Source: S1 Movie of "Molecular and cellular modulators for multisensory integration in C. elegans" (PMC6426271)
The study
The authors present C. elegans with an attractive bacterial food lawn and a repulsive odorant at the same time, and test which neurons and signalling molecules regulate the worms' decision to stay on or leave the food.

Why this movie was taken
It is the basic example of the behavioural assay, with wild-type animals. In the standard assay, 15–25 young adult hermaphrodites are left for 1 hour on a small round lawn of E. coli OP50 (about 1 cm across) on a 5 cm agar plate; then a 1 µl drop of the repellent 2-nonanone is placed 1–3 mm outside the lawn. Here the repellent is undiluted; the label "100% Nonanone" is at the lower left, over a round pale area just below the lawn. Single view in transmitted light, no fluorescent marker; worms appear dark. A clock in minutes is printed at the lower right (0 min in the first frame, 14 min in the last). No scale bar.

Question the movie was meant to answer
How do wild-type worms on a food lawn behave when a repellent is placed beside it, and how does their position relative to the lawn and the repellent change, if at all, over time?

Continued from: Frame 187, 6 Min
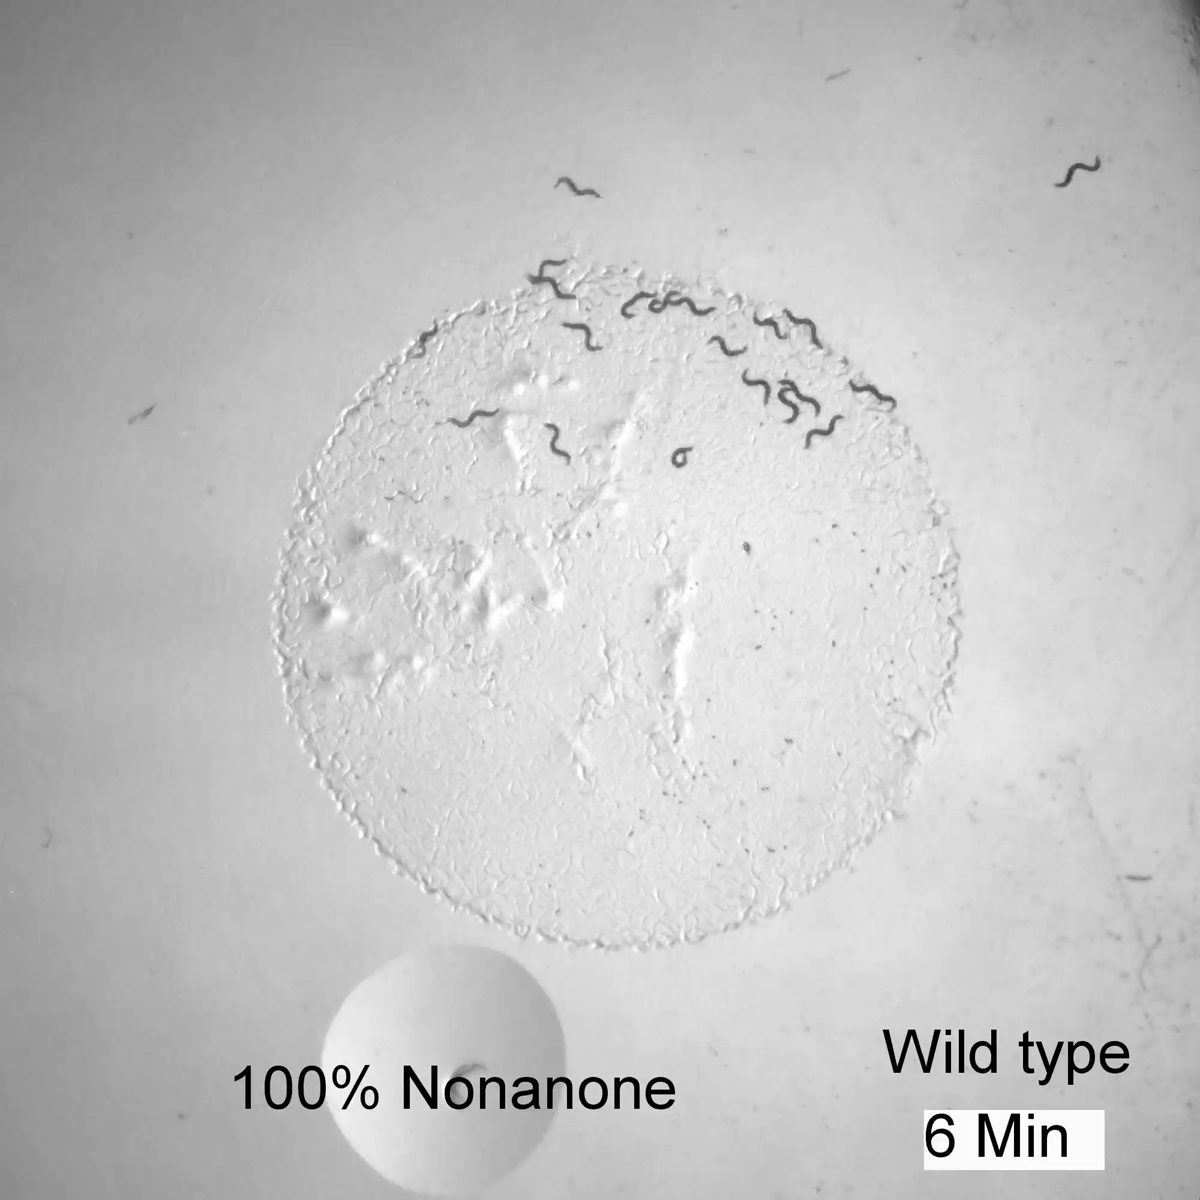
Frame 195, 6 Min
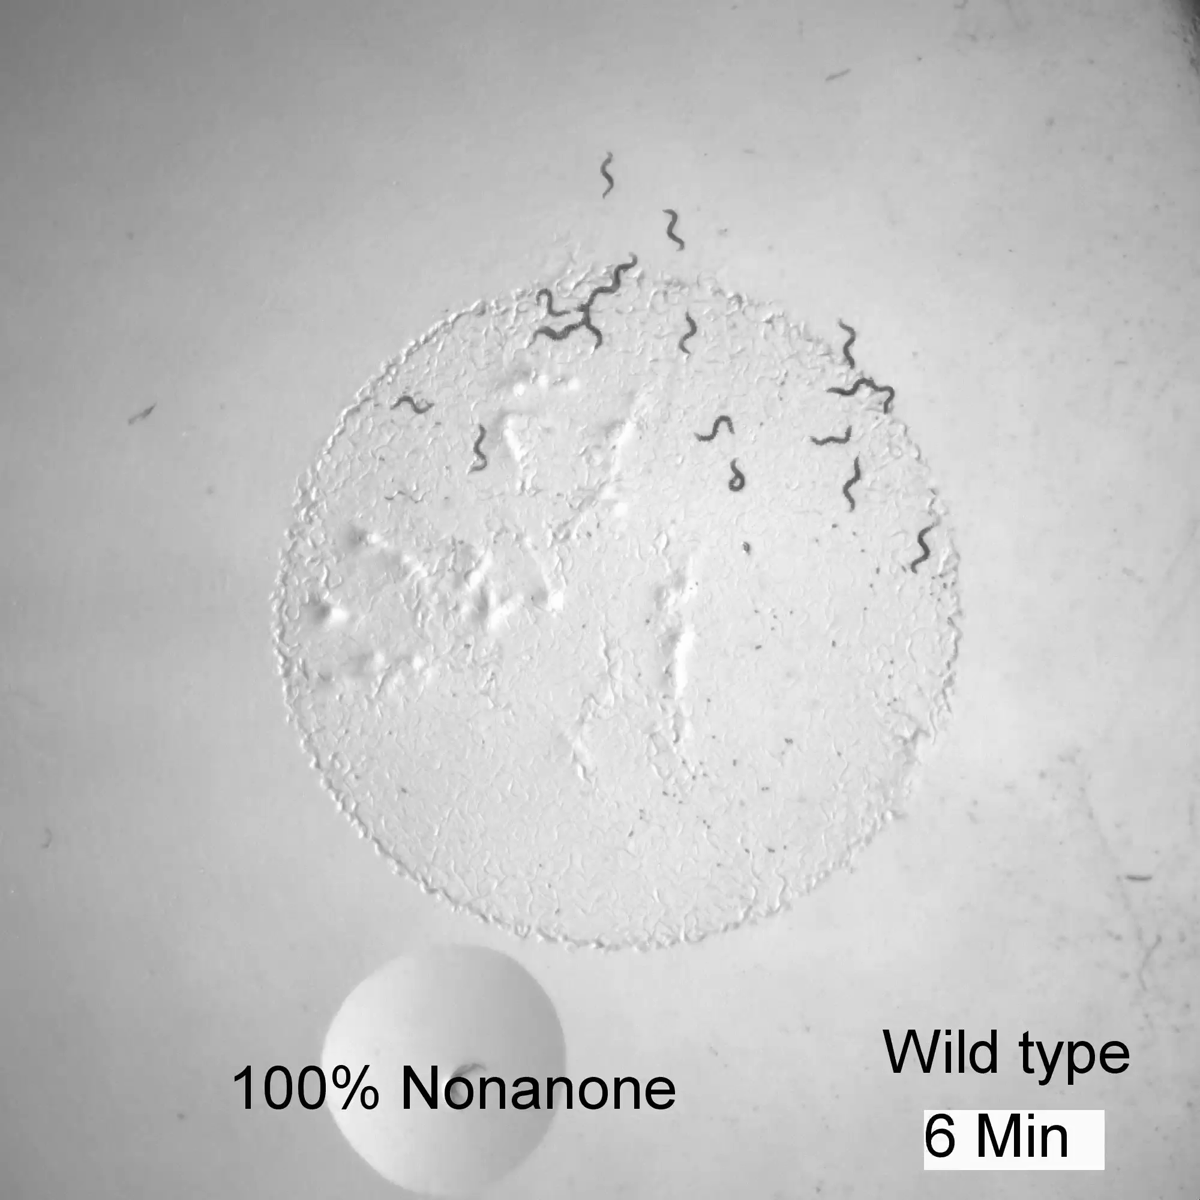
Retention and avoidance now give different outcomes in different worms: one leaves, two hover outside the food, and the rest stay on it. The distant animal kept crawling away from the drop until it left the field. Such a sustained run supports its being a real departure, though a later return cannot be excluded.

Beyond the far rim, a second worm joined the one already outside, and both curled tightly at about the same time, probably in omega turns. Their paths then seem to diverge, one outward and one back toward the lawn, although they passed too close to be sure of identities. If so, a turn does not itself commit a worm to leaving; its exit heading, and the balance of odour and food cues, would matter.

On the food, the group has loosened into a cluster at the far rim and a scatter along the flank farther from the drop. Worms venture inward almost to mid-lawn, yet the facing half remains empty, so avoidance still limits how they use the food.

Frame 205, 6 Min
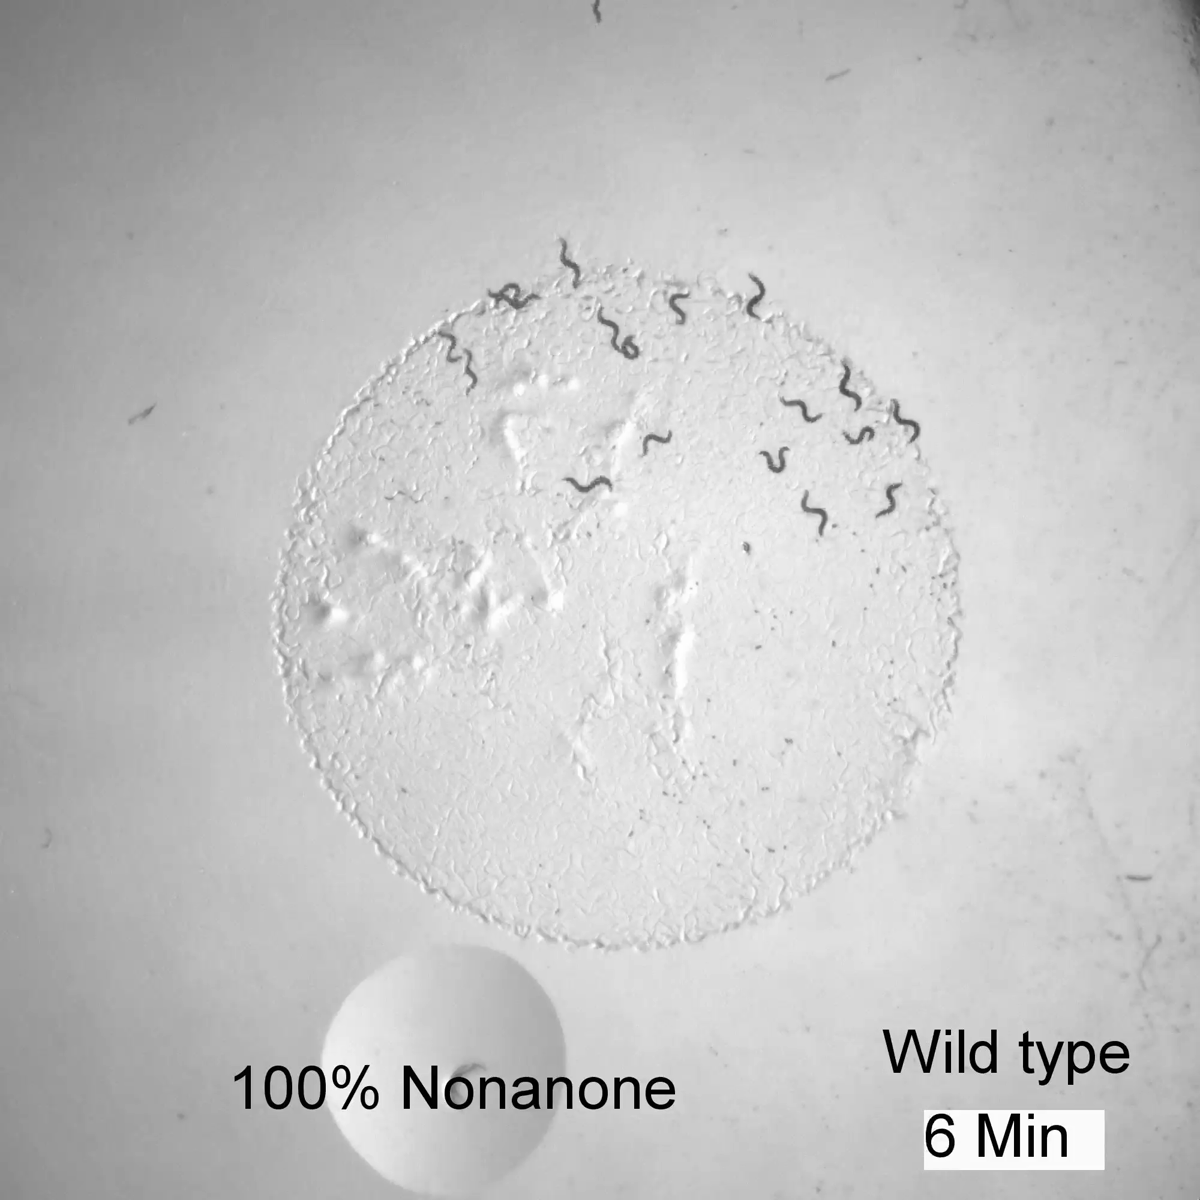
The two worms that turned outside the food have now split: one keeps leaving and the other goes home. The outer animal holds a nearly straight run away from the drop and is at the field edge, another probable departure. Its neighbour crawls straight back across the rim into the lawn. This supports the earlier idea that exit heading, rather than the turn itself, separates leaving from returning. Once a worm is far out, weakening food cues probably make return less likely, though it could still come back.

Retention still prevails for the rest. A worm that slipped just past the flank farther from the drop bent sharply at the border and regained the food. Another ventured inward to about mid-lawn, coiled there, and apparently withdrew. Sharp turns thus appear to confine worms on both sides: probably loss of bacterial contact outside, and inside rising odour, which ASH is known to convert into turns. The facing half remains empty, so any adaptation to the odour is still incomplete.

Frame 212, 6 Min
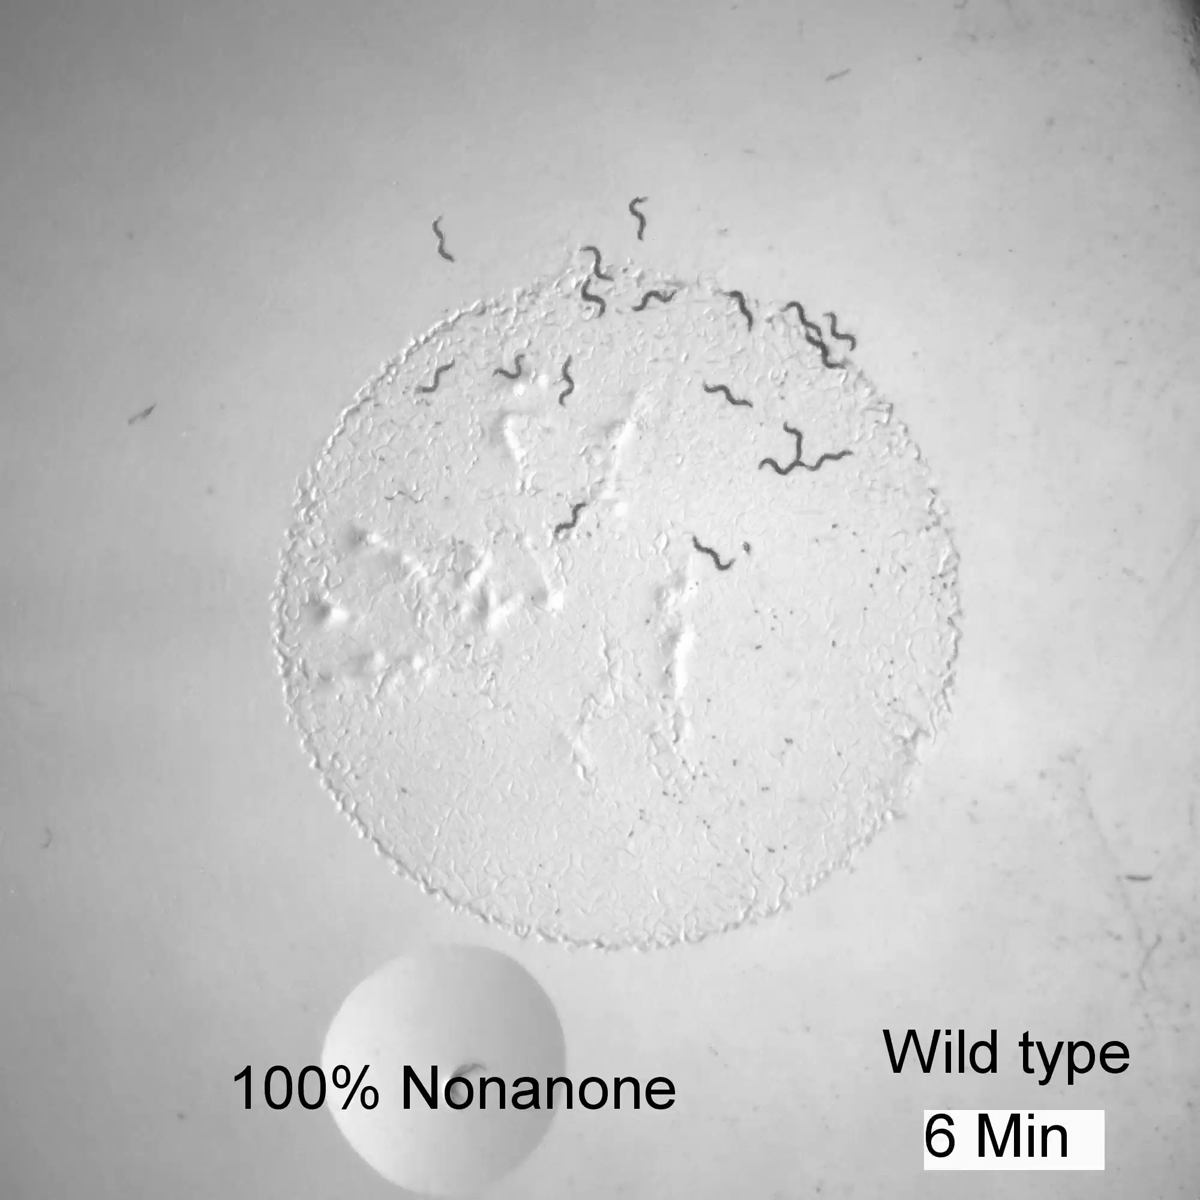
Worms on the food are relaxing their avoidance unevenly: two press inward while others test the opposite border. The pair already in the interior separated and crept on to just short of mid-lawn, one heading roughly toward the drop, without turning back yet. The odour there may have weakened, their sensory response may be adapting, or these may be ordinary foraging runs that will end in reversal. The facing half is still empty.

Avoidance still shapes the rest. Most worms on the flank farther from the drop shifted toward the far rim, where several now overlap, although others remain farther in.

At the border, the earlier departing worm left the field, and the one straddling the rim stepped out, then apparently came back to the food edge. Two others have since crossed and crawled about a body length or two onto bare agar. Neither has yet made the long outward run that marked the probable departures, so these may still be excursions that loss of bacterial contact will reverse.

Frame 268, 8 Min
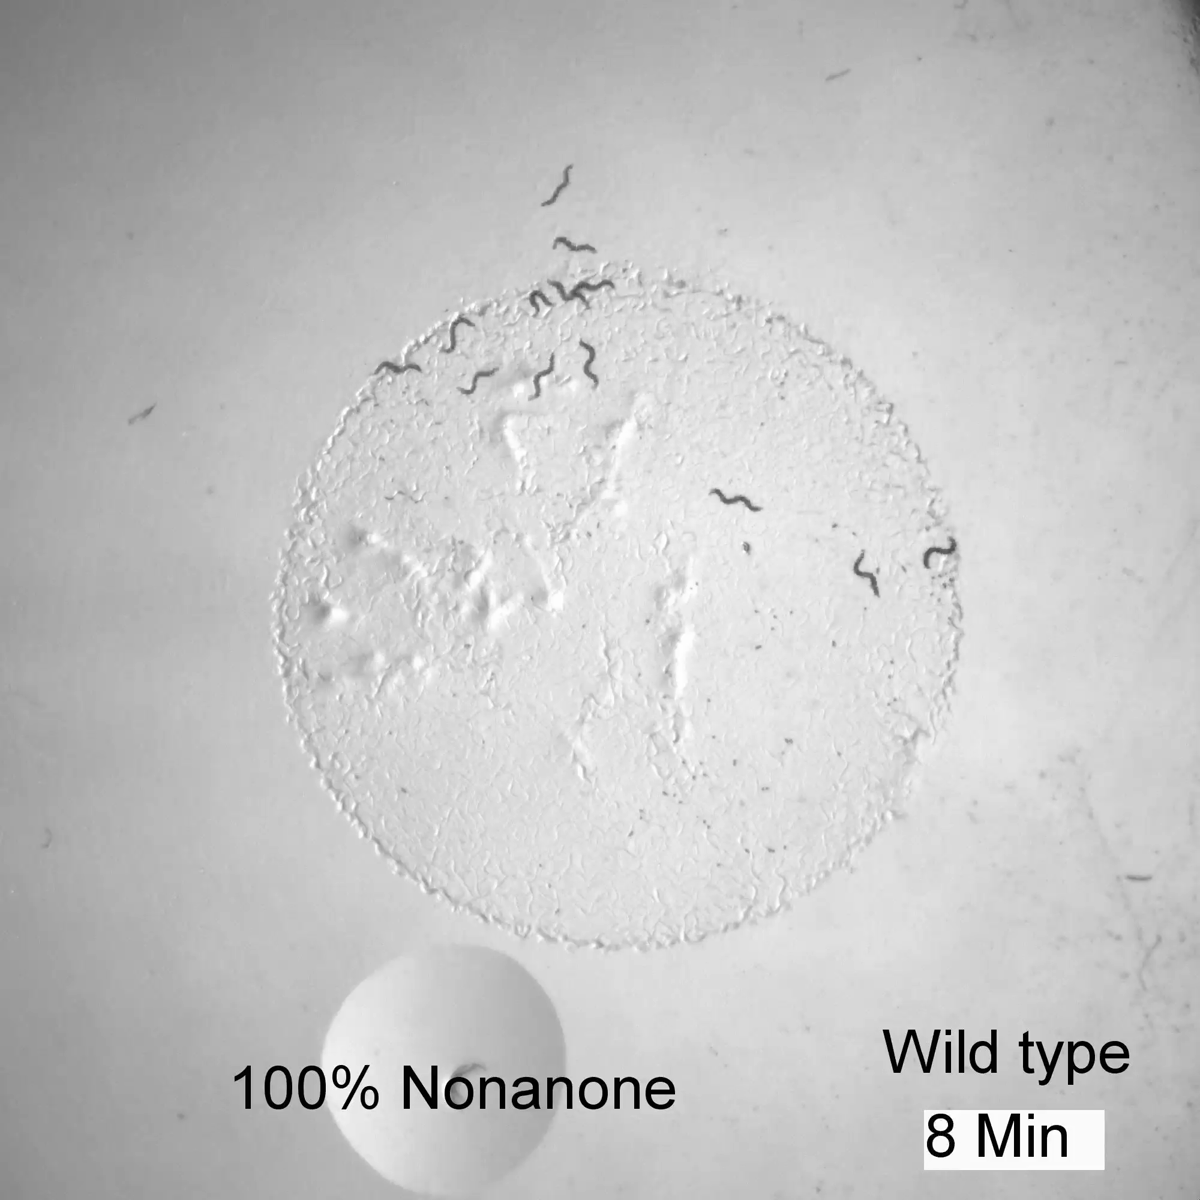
Avoidance is now overriding food retention in more worms, and they leave in bursts rather than as a steady trickle. Three animals that had crossed the far rim within a few seconds of one another ran outward and were all off the field by about 7.5 min. Shortly before 8 min three more crossed, and one worm came back into view from beyond the field edge. These four mingled and turned on the bare agar; by about 8.5 min three had run off the field, while the one toward the nearer flank curled and crawled back to the rim. About 13 worms remain in view, against about 18 before, and two are now outside the food.

Rising leaving despite abundant food suggests that prolonged odour exposure is shifting the balance toward avoidance, perhaps through circuits downstream of the sensory neurons. Leaving may also be probabilistic: on food without repellent, worms leave at a low, random rate while roaming (PMC10752585), and the odour could be raising that rate.

The earlier inward pair did not press on. One coiled and withdrew toward the far group; the other turned sideways to the farther flank, crept some way along its border toward the drop's side, then turned back. The remaining worms form two groups, one along the far rim toward the nearer flank and three worms toward the farther flank. The most distant rim between them is empty, so local foraging and turning, besides the odour gradient, probably shape position. The facing half of the lawn's interior remains empty.

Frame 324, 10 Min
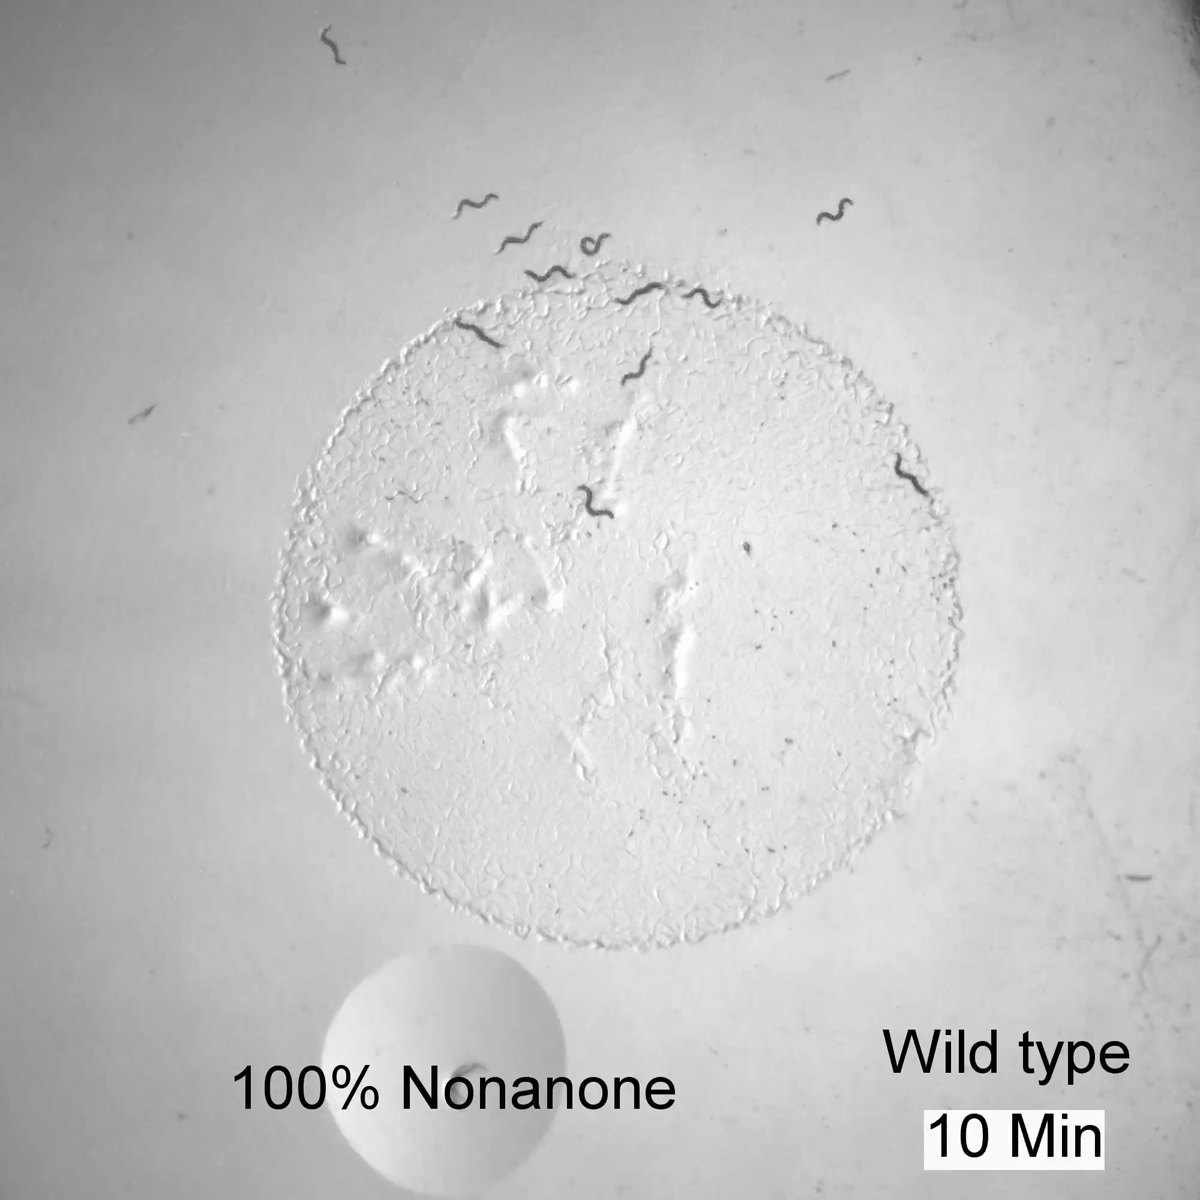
Worms keep leaving the food one by one, and by 10 min a larger group is testing the bare agar: of about 12 in view, six are beyond the lawn and others lie on its rim. The animal that led the way out before 9 min ran straight off the field just after 9 min. Several crossed the far rim soon afterwards; most returned, but one ran far out. That worm then behaved differently from the earlier leavers. Instead of leaving view it turned near the field edge, came part of the way back, and has now wandered far from the food for more than a minute. With odour and food cues both weak there, it may have switched to local search.

Near 10 min a new wave emerged, including one worm away from the others beyond the farther flank. One is curled in a ring, probably an omega turn, so its next heading is undecided. The earlier reversals suggest that contact with bacteria still recalls many worms, while continued odour exposure probably raises the chance that an excursion becomes a departure.

On the food, one animal from the farther flank coiled near mid-lawn, then returned to the rim and crept along it away from the drop. Another is inward, yet the facing half remains empty, arguing against full adaptation to the odour.

